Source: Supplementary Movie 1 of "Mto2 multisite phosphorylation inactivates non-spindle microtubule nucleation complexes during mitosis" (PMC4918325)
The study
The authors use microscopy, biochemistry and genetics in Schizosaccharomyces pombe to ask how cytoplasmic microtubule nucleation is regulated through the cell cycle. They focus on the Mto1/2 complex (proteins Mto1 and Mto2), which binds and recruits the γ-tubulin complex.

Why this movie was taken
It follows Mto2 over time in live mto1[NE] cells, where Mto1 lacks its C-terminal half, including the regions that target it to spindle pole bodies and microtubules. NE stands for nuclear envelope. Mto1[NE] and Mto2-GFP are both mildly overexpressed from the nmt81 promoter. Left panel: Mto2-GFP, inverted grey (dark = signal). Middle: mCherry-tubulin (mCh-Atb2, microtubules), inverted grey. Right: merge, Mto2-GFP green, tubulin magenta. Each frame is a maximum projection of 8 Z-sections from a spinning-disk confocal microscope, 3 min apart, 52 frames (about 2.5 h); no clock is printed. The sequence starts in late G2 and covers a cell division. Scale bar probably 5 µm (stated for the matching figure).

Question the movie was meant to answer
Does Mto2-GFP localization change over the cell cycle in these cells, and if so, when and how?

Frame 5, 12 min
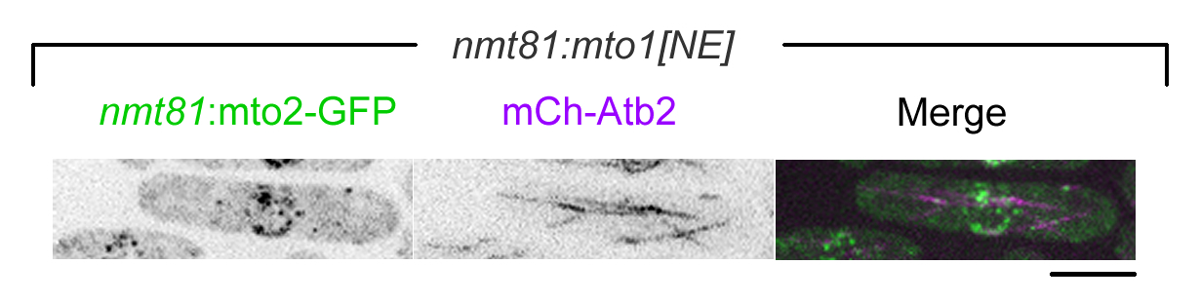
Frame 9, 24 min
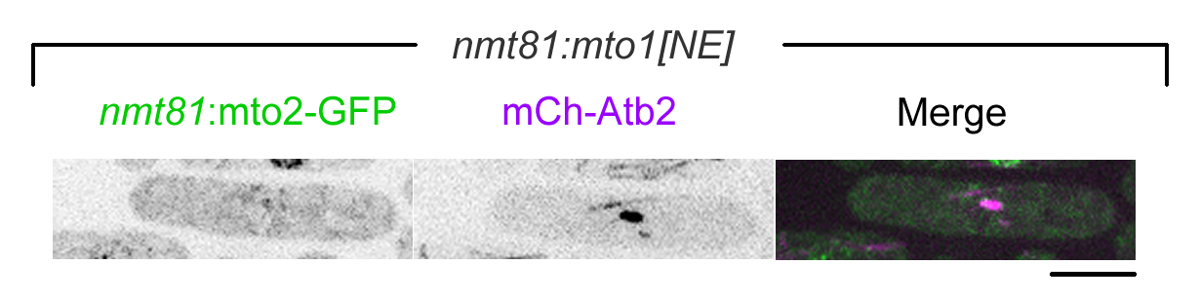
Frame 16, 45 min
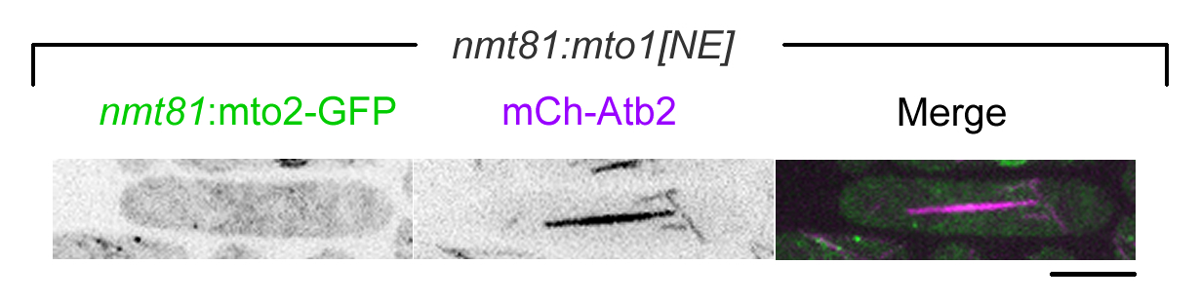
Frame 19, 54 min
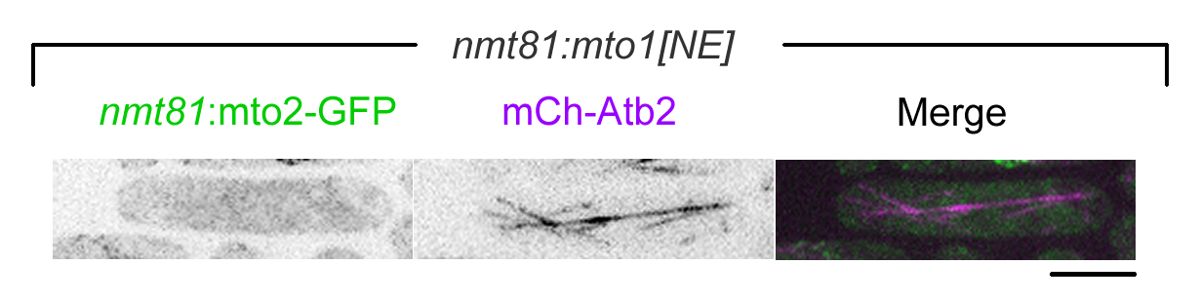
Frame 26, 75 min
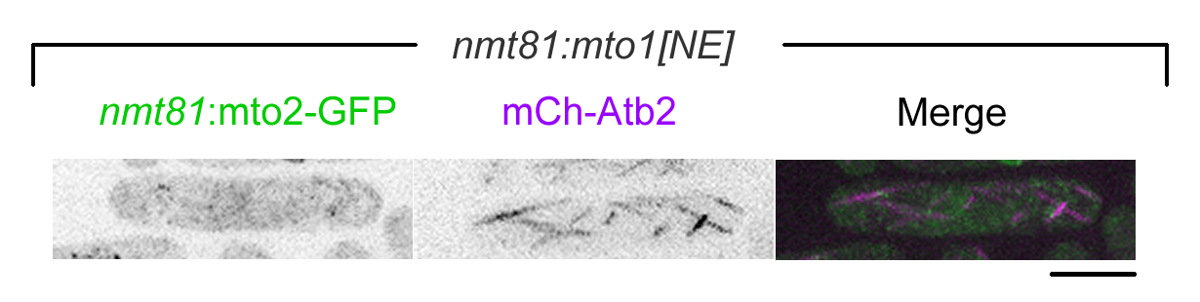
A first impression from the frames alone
Cytoplasmic microtubules return in anaphase B, well before Mto2 visibly reassembles on the envelope. Seen: short cytoplasmic microtubules appear at 42 min, lie in both halves by 48-54 min and form a full array by 60-63 min. Mto2-GFP remains mostly haze, with clear puncta at the daughter nuclei only from about 66-72 min and rims at about 87 min. Established: Mto1/2 is a major activator of cytoplasmic γ-tubulin complexes, and Mto1 lacking its C-terminus is not expected to support pole-based asters. Inference: nucleating competence and conspicuous multimerization may be separable. The source could be small Mto1/2 assemblies, an Mto2-independent nucleator, or microtubules released from the spindle.

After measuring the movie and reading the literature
Microtubules return before bright Mto2 spots do
In the one dividing fission yeast cell filmed, microtubules outside the nucleus reappear while the spindle is still lengthening, about 24 minutes before bright spots of the nucleation factor Mto2 return; why this is so was not tested, though Mto2 complexes too dim to see are the likeliest reason.

What could not be tested comes first. There is one cell, no Mto2 depletion and no fast or gamma-tubulin imaging at mitotic exit, so the cause is open. The one direct test available, whether Mto2 spots sit on the new microtubules, found no excess.

Fission yeast switch off cytoplasmic microtubule nucleation on entering mitosis, when Mto2 is phosphorylated and the Mto1/2 complex falls apart. The finding concerns the return. In this cell tubulin marks only the spindle at 36-39 min. At 42 min, with the spindle about 6.2 um long, short pieces lie about 1.2 um beyond its right end; by 51 min both halves contain microtubules, the spindle still intact. After spindle loss at 57 min the array is about as extensive as in G2. Bright Mto2-GFP peaks number about 16 per frame at the start, 1-2 from 27 to 63 min, 5.5 at 66-75 min and 22 from 87 min. Bleaching does not explain the gap. The order is seen, for bright puncta.

Two results limit it. Dim peaks may begin to rise at 57 min (p 0.02-0.04 uncorrected), so the lag for dim Mto2 may be nearer 15 min. And peaks near the microtubules of 42-51 min are 5 of 70, 6.8 expected, while added spots of amplitude 60 are recovered. Spots much dimmer than that would be missed.

Since mto1[NE] cells without Mto2 make no new cytoplasmic microtubules, and Mto1-Mto2 binding recovers gradually after mitosis, I still favour dim, dispersed or brief Mto1/2 complexes, at about even odds. Spindle escape is known and probably contributes after 57 min, but explains poorly the early detached pieces. Mto2-independent nucleation is not excluded. True asters are unlikely, as only truncated Mto1 is present and it does not reach the poles.

The paper prints these frames in Fig. 1c without remark in the text read. Fig. 8a draws puncta as forming at higher phosphorylation than nucleation; this cell shows the reverse at the movie's sensitivity. Earlier work found scattered late nucleation when Mto1 lacks its targeting motif, and wild-type astral microtubules appear in early anaphase B. What remains new is the order relative to visible Mto2, in 1 of 1 division. That nucleation and multimerization are separable is not shown. Fast imaging of Alp4 and Mto2 from anaphase onset at native expression, with and without Mto2, would decide.

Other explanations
1. Escape or shedding from the spindle: about 23% as main source at 42-51 min, and a likely contributor from 57 min. FOR: documented at the end of mitosis in cells lacking Mto1-dependent nucleation; no Mto2 excess on the new microtubules. AGAINST: first pieces appear 12-15 min before spindle loss, about 1.2 um beyond the pole, oblique, with the spindle intact; escape yields few microtubules, here the array reaches G2 extent.
2. Mto2-independent or non-multimeric nucleation: about 14%. FOR: no Mto2 excess on the new microtubules. AGAINST: no de novo nucleation in mto2-deleted mto1[NE] cells, and multimers reported as critical. Overexpression leaves it open.
3. Astral microtubules from the poles: about 8%. FOR: wild-type astral microtubules emerge in early anaphase B and need Mto1 but not Mto2; a 45-min piece points near the right pole. AGAINST: genotype shows only truncated mto1, which does not reach poles; loss of the motif abolishes astral microtubules.
4. Artefact of bleaching, focus or display: under 5%. AGAINST: steady haze, returning puncta, microtubules in consecutive frames.
Linked factor: release of tubulin and stabilisers from the spindle nucleus may favour cytoplasmic polymer; untested here.

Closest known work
PMC2989437 (opened), nearest: Mto1(1-1051), without the localization motif, lacks astral and post-anaphase arrays but shows sporadic random nucleation instead; authors infer temporal control is intact. Same: late-mitotic nucleation without targeting. Left as new: the order relative to visible Mto2 puncta, in 1 cell, with Mto1[NE].
PMC3989768 (opened): defines Mto1[NE]; puncta and nucleation need Mto2; about 13 copies per punctum; spindle escape. No mitotic-exit time course in the passages read.
PMC6468777 (passages): wild-type astral microtubules in early anaphase B, post-anaphase array in late anaphase B. Similar timing, different sources.
PMC6008054 (passages): Mto1 docks at nuclear pores via Crm1; no exit timing in the passages read.
PMC10914512 (passages): Orb6/MOR phosphorylates Mto2; interphase and mitotic entry.
PMC4918325: source.

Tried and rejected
First segmentation followed neighbouring cells; numbers discarded. Mean GFP on microtubules against shifted masks: z -0.9 to 2.5 at 42-63 min (2.5 at 57 min), but no signal in interphase either, so no positive control. It was replaced by peak counting with injected spots, which came out against visible puncta on the new microtubules; in interphase the same count gives 56 of 108 against 44 expected, a modest excess that nuclear geometry could cause. "Mto2 stays at its mitotic minimum to 63 min" narrowed to bright peaks, since dim peaks may rise from 57 min. Spindle traces at 51 and 54 min rejected (fragmented). Repeats in Movies 2 and 3 impossible; neighbours only partly in view.

